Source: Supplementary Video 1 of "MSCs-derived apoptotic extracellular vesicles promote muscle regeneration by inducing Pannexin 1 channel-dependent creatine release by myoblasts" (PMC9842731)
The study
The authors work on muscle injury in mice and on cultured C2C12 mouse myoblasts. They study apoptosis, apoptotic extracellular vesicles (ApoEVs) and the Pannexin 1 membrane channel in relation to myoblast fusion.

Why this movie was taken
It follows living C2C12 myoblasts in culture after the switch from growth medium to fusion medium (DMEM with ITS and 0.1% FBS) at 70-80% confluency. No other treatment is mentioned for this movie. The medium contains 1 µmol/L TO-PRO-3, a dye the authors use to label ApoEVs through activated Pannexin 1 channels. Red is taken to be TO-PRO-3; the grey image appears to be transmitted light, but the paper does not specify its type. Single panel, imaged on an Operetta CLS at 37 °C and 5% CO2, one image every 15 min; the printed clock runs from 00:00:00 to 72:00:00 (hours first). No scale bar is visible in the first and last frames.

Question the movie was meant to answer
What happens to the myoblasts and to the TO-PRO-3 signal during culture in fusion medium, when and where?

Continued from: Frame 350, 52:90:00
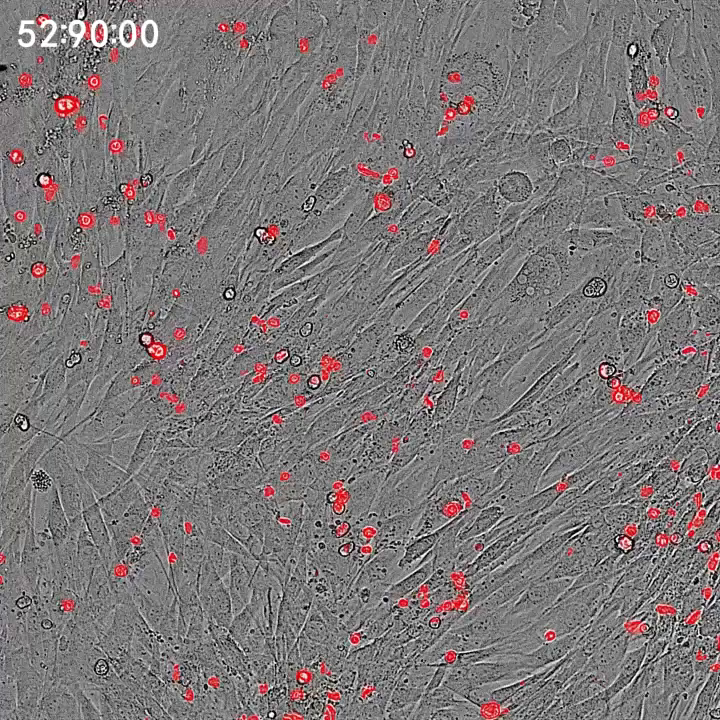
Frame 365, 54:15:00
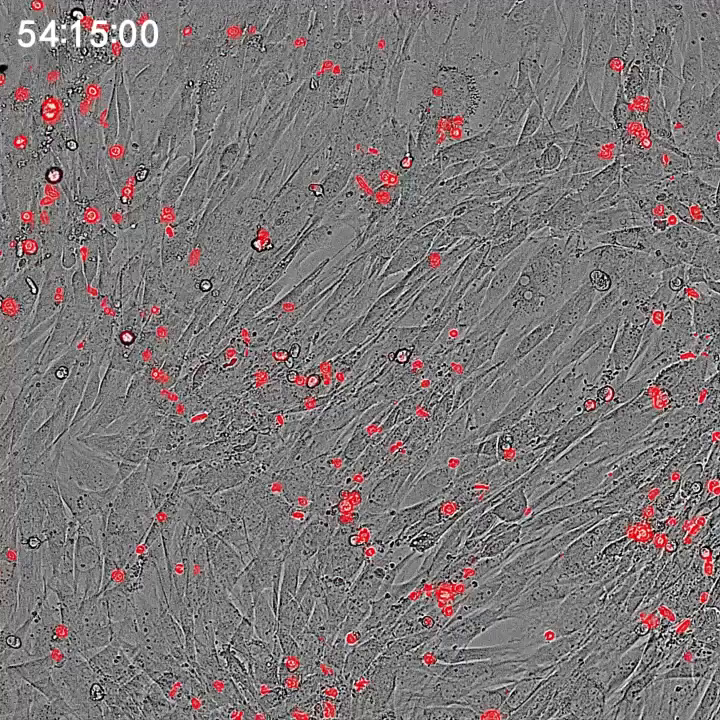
Apoptotic myoblasts keep passing through loading and then collapse, while dye-free neighbours divide. The lower-right rosette, which held TO-PRO-3 behind a crisp edge, becomes a labelled cluster with no outline by 53:15, so hours of waiting again end quickly, as membrane failure would predict. The vesicle-packed cell near the centre condenses into a smooth-edged body with faint internal dye by 54:15, placing first entry within little more than an hour of blebbing here; the granular body right of centre stays almost dark. Two crisp bodies on the left also hold faint dye, probably through Pannexin 1, though a slow leak could do the same.

The large round cells in the upper right were probably mitotic: one is no longer round and the other now looks like a pair. Right of centre, another cell rounds up, then appears split by 54:00. The vesicle-packed body at lower left has left its place, so it may have drifted in rather than blebbed there.

Migrating survivors probably separate labelled remnants from their neighbours. No clear fusion is visible.

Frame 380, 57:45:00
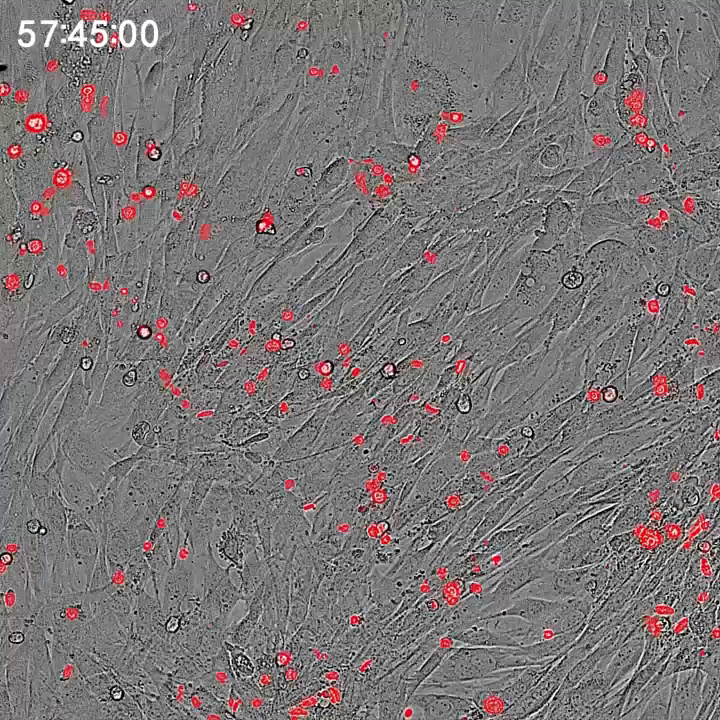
Apoptosis is recruiting further myoblasts, mostly on the left, while cells already dye-loaded wait different lengths of time before collapsing. Of the two crisp, faintly TO-PRO-3-positive bodies noted there, the upper one becomes a bright cluster without an outline by 55:60, whereas the lower stays sharp-edged through 57:45. Permeability to dye therefore does not set the time of collapse, consistent with channel entry and final membrane failure being separate steps.

New vesicle-packed, largely unlabelled bodies appear among the left and lower-left spindles. One left of centre is granular by 55:60 and has compacted into a smooth-edged, still dye-free body by 57:45, so contraction again precedes detectable entry. The granular body right of centre also remains almost dark.

Some survivors probably still divide: two adjoining dye-free cells appear beside a bright remnant at 56:15 and are no longer rounded by 57:45. Others spread into the lower cell-free space. Labelled bodies are not clearly more numerous, and no fusion is evident.

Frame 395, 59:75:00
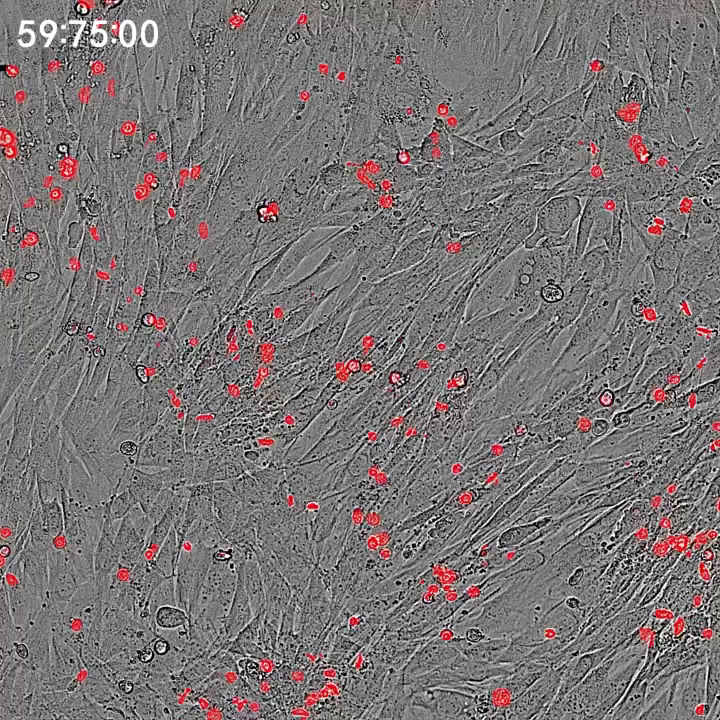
Apoptotic myoblasts on the left keep reaching collapse after dye-loading stages of very different length. One small, crisp body, dye-free through about 56 h, shows a trace of TO-PRO-3 inside by 57:15, clear internal dye behind its outline at 57:45, and is a bright cluster without that outline by 57:75. Its loading stage thus lasts under about an hour, against many hours in others, so first entry, probably through Pannexin 1, and final membrane failure can follow each other closely. Above it, a body partly labelled behind a crisp edge collapses only between 58:30 and 59:60. The lower dye-loaded body I have been following stays sharp-edged to 59:75.

Contraction continues upstream of labelling. The ragged, vesicle-packed cell at lower left shrinks to a small dark remnant by 58:30, and the smooth-edged body left of centre remains dye-free, as does most of the granular body right of centre.

Two adjoining, dye-free rounded cells right of centre by 59:75 may be mitotic daughters, though early death is possible. Labelled bodies remain widespread without a clear surge, survivors stay aligned, and no fusion is evident.

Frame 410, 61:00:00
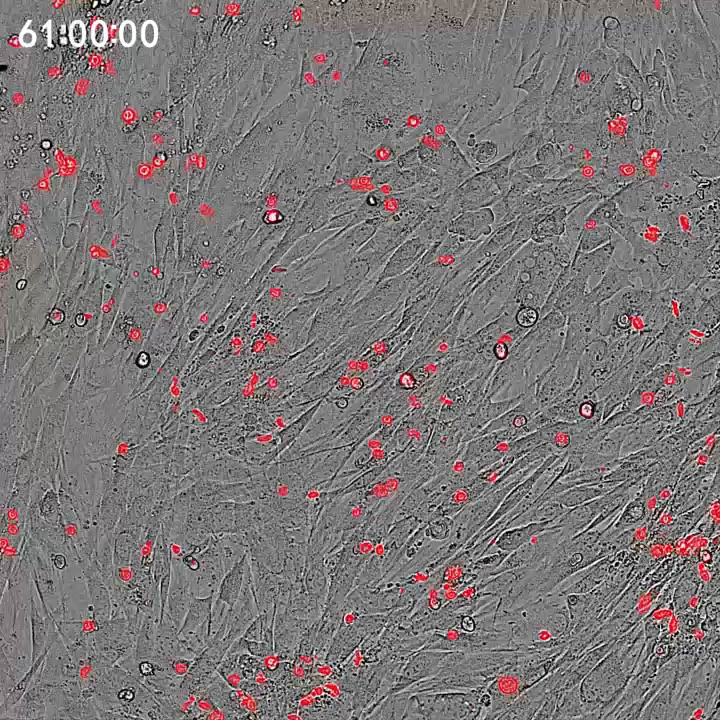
Apoptotic myoblasts on the left finish dying by two routes at once. The smooth-edged body left of centre, dye-free for hours after compacting, is still crisp and unlabelled at 59:90 but a TO-PRO-3-positive cluster without that outline by 60:15. Any Pannexin 1 entry there was too brief or faint to resolve, or rupture admitted the dye first. Farther up, a crisp body already holding dye stays intact through 60:60 and becomes an outline-free cluster only by 61:00. The dark body beside it remains largely unlabelled, again arguing that collapse is timed within each cell rather than by its neighbour. A large granular body right of centre also stays dye-free, while a crisp body below it now holds dye.

The adjoining round cells right of centre and a large oval cell at lower left disappear as rounded forms, without an obvious labelled remnant at their sites, which favours division and reattachment. Labelled bodies show no clear surge, survivors stay aligned, and no fusion is clear.

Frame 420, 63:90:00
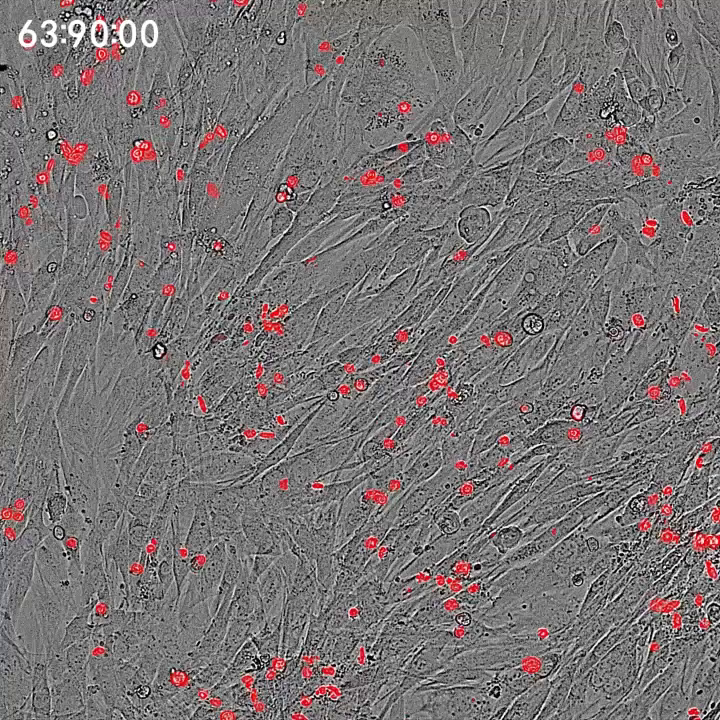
Several apoptotic myoblasts that had been holding dye now reach final collapse within about an hour and a half. Two crisp, TO-PRO-3-loaded bodies near and right of centre lose their outlines by about 62:60, and the central one has broken into several labelled pieces by 63:90. A third, above and left of centre, stays intact through 62:75, then splits into a mixed cluster of labelled and dark fragments, so one dying cell probably sheds both dye-positive and dye-poor vesicles. A similar loaded body further right keeps its edge, so collapse remains asynchronous.

At lower left, a small body that already holds some dye behind a crisp edge at 61:00 becomes a bright cluster without that edge between 62:30 and 62:45, beside an older labelled remnant. It therefore also passes through the loaded stage rather than going straight from dark to bright.

Other cells enter upstream: a granular cell at upper right becomes a dark, vesicle-packed, mostly unlabelled body by 63:90, probably blebbing. The granular body right of centre remains dye-free. A large cell above centre becomes smoothly oval without dye; division or early death is possible. Survivors stay aligned, with no clear fusion.

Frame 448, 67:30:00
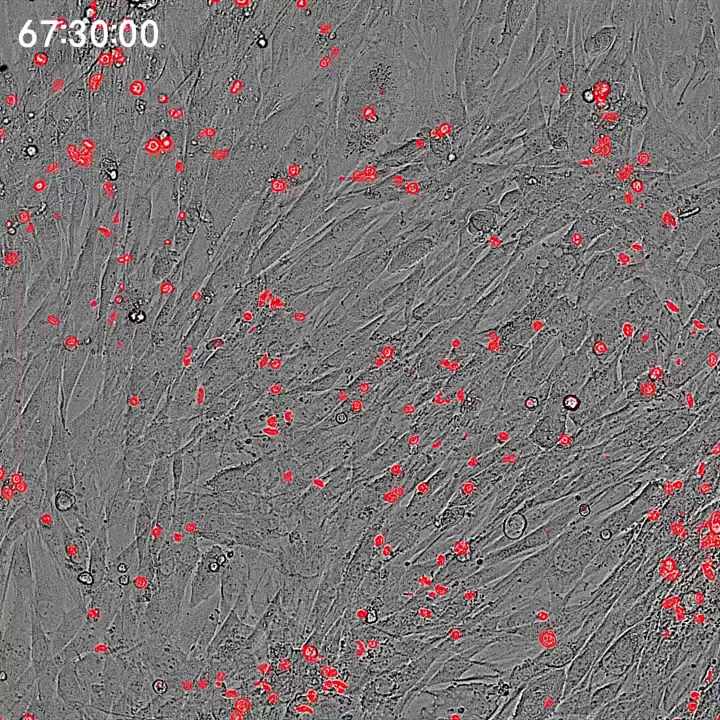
Apoptotic myoblasts that had stayed dye-free are now crossing into the labelled state. The granular body right of centre, which excluded TO-PRO-3 for many hours, becomes a bright cluster by 64:60 and later lies in pieces, so its resistance was again a long delay. The vesicle-packed cell at upper right takes a shorter path: it condenses into crisp, largely unlabelled bodies by 65:00, and part is strongly labelled by 66:90. Contraction and blebbing probably precede Pannexin 1 opening or rupture there too. A nearby dye-loaded body right of centre keeps its sharp edge throughout.

A dye-free cell below and right of centre rounds into a large, smooth sphere by 65:00 and stays so to 67:30. That is long for normal mitosis, so mitotic arrest or early death is plausible. The oval cell above centre also persists without visibly dividing, weakening my division reading.

Labelled remnants disperse among aligned survivors without a clear surge, and no fusion is clear.

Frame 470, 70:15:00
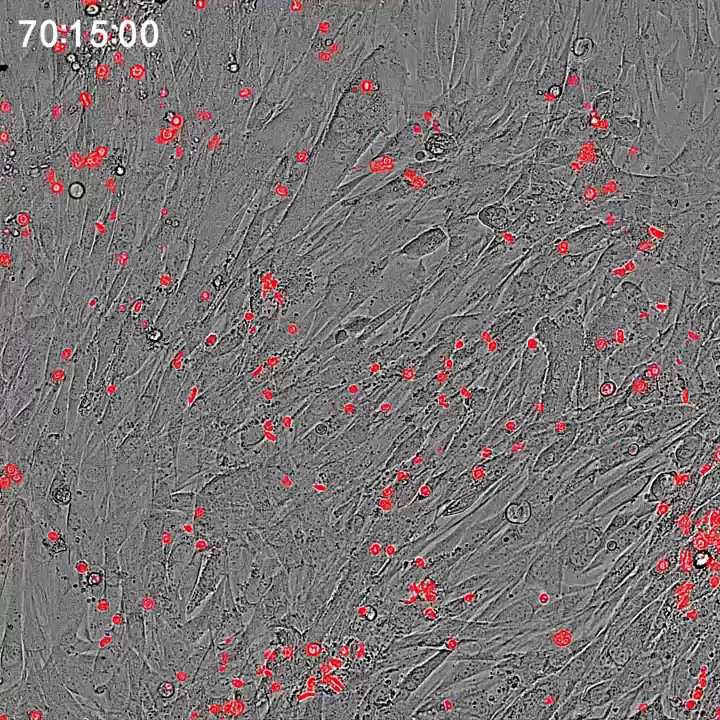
Myoblasts are still entering apoptosis almost three days after serum withdrawal, even as others probably divide. In the upper centre, a cell blebs into a dark, vesicle-packed body between about 69:15 and 69:60 and stays mostly unlabelled to 70:15, so contraction again precedes strong TO-PRO-3 entry. Small crisp bodies at lower left gain internal dye without losing their edges, while the loaded body right of centre still keeps its outline. This repeated lag fits Pannexin 1 opening or a slow leak before final membrane failure.

Near the debris-rich right side, two adjoining dye-free round cells appear at 69:60 and are no longer a rounded pair by 70:90, as expected for mitotic daughters flattening. The large smooth sphere below and right of centre remains undivided and dye-free, so ordinary mitosis is now unlikely; arrest, early death or a large vacuole are possible. The persistent oval cell above centre also gains a sharper outline without dividing. Labelled remnants do not clearly surge, and no fusion is evident.

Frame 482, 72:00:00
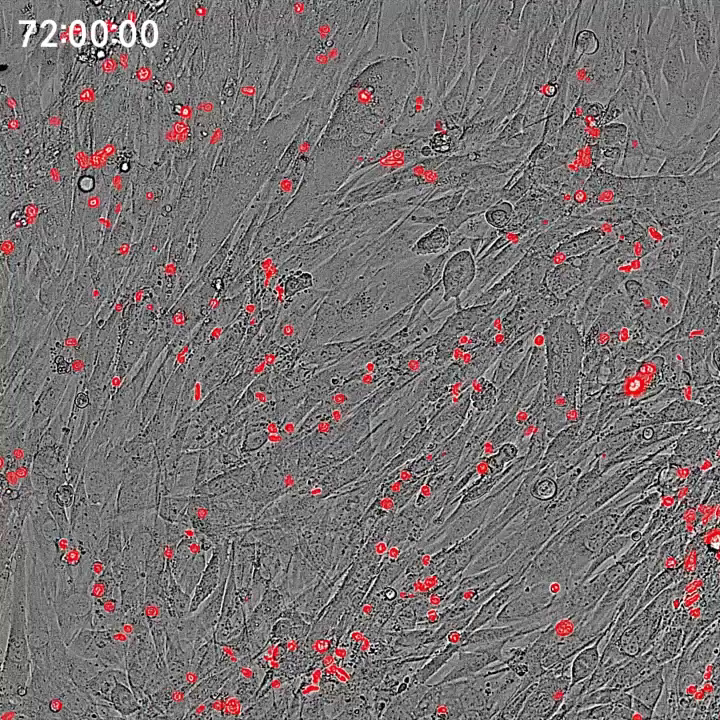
Apoptotic myoblasts are still entering and finishing death at 72 hours, so this culture ends without a quiet phase. The loaded body right of centre, sharp-edged for many hours, drifts up against an older labelled remnant and then loses its outline between 71:90 and 72:00, so the two form one intensely TO-PRO-3-positive cluster. That long hold and sudden loss again fit early permeability, probably through Pannexin 1, followed by membrane failure, although part of the brightness belongs to the neighbour.

Upstream, the vesicle-packed upper-centre cell shrinks while staying largely dye-free. The persistent oval cell above centre becomes smaller and granular, now favouring early death over division. Another granular body contracts beside a labelled cluster left of centre. A smooth, dye-free oval cell newly appears near centre; its fate is open. The large sphere below and right of it remains undivided and unlabelled.

Over three days, labelled remnants have spread from sparse specks throughout the aligned sheet. A few broad or strap-like survivors could be multinucleated, but nuclei and cell borders are too indistinct to confirm it. The movie shows death alongside alignment, but no clear fusion or ApoEV uptake.

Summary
Withdrawing growth factors should push C2C12 myoblasts out of the cell cycle and toward alignment and fusion, while some die by apoptosis. Here, the myoblasts first kept dividing and migrating, closing the last large gap by about 11 h and rearranging from polygonal cells into spindle streams; local alignment rose until about 13:60 and then changed little. TO-PRO-3 marked only specks at 00:00. By 16:45 dying cells clustered mostly on the left, though a spread, aligned spindle on the right was also starting to bleb. By 25:75 they were scattered across most of the sheet, and by 35:00 labelled bodies were about fourfold more numerous and everywhere. Labelled area then nearly doubled again by about 49 h and stayed almost level (within about 15%) to 72:00, although cells kept dying, probably balanced by dispersal or clearance.

Many dying cells blebbed while dye-free, loaded dye behind a crisp outline, then collapsed into bright clusters. Known caspase opening of Pannexin 1 (PMC7806264) could explain the loading, and membrane failure the collapse. Moving survivors probably carried or sheared remnants while staying aligned. (The printed hours advance steadily, but the minutes cycle from 0 to 90 independently of them, and some clock steps show no new image, so short intervals are approximate.)

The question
The movie answers this partly. Myoblasts fill the sheet and align by about 13:60–16:45. TO-PRO-3 rises from specks (00:00) to mostly left-sided clusters (16:45), becomes widespread between 25:75 and 35:00, with the lower right filling before the lower left, climbs to a plateau near 49 h and holds there to 72:00, with labelled remnants lying among aligned survivors. The timing and spread of label are therefore clear, as is blebbing before strong labelling in several followed cells. Fusion is not: broad or strap-like cells at 72:00 could be multinucleated, but nuclei and borders are too indistinct. ApoEV uptake, Pannexin 1 dependence and any causal link between death and fusion cannot be judged here.

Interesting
1. Dye loading and collapse are separable, and the wait varies. Some bodies held dye behind a sharp edge for hours (one right of centre until about 72:00), one for under about an hour (57:15 to 57:75), and two went from dye-free to bright between successive images (about 60:00 and 64:60). This could mean channel opening and rupture are controlled separately. Moderately sure; test with a caspase reporter, a larger impermeant dye, and Pannexin 1 loss.

2. Some rounded cells probably divided on days two and three (50:75, 54:15, 70:15). Insulin in ITS may sustain a cycling or reserve-like subset. Moderately sure, since detachment or death can mimic this; test with FUCCI or EdU plus myogenin, with and without insulin.

3. Broad cells might take in remnants: a labelled body overlies one at 72:00, and C2C12 myoblasts can engulf dead cells in other work (PMC10684882). But the clear round inclusions in another broad cell are already there by 13:60, before death was common, and two persist unlabelled for about two days, so they are more likely vacuoles. Low confidence; test with membrane-labelled myoblasts, pH-sensitive labelled apoptotic cells, confocal sections and phosphatidylserine blockade.

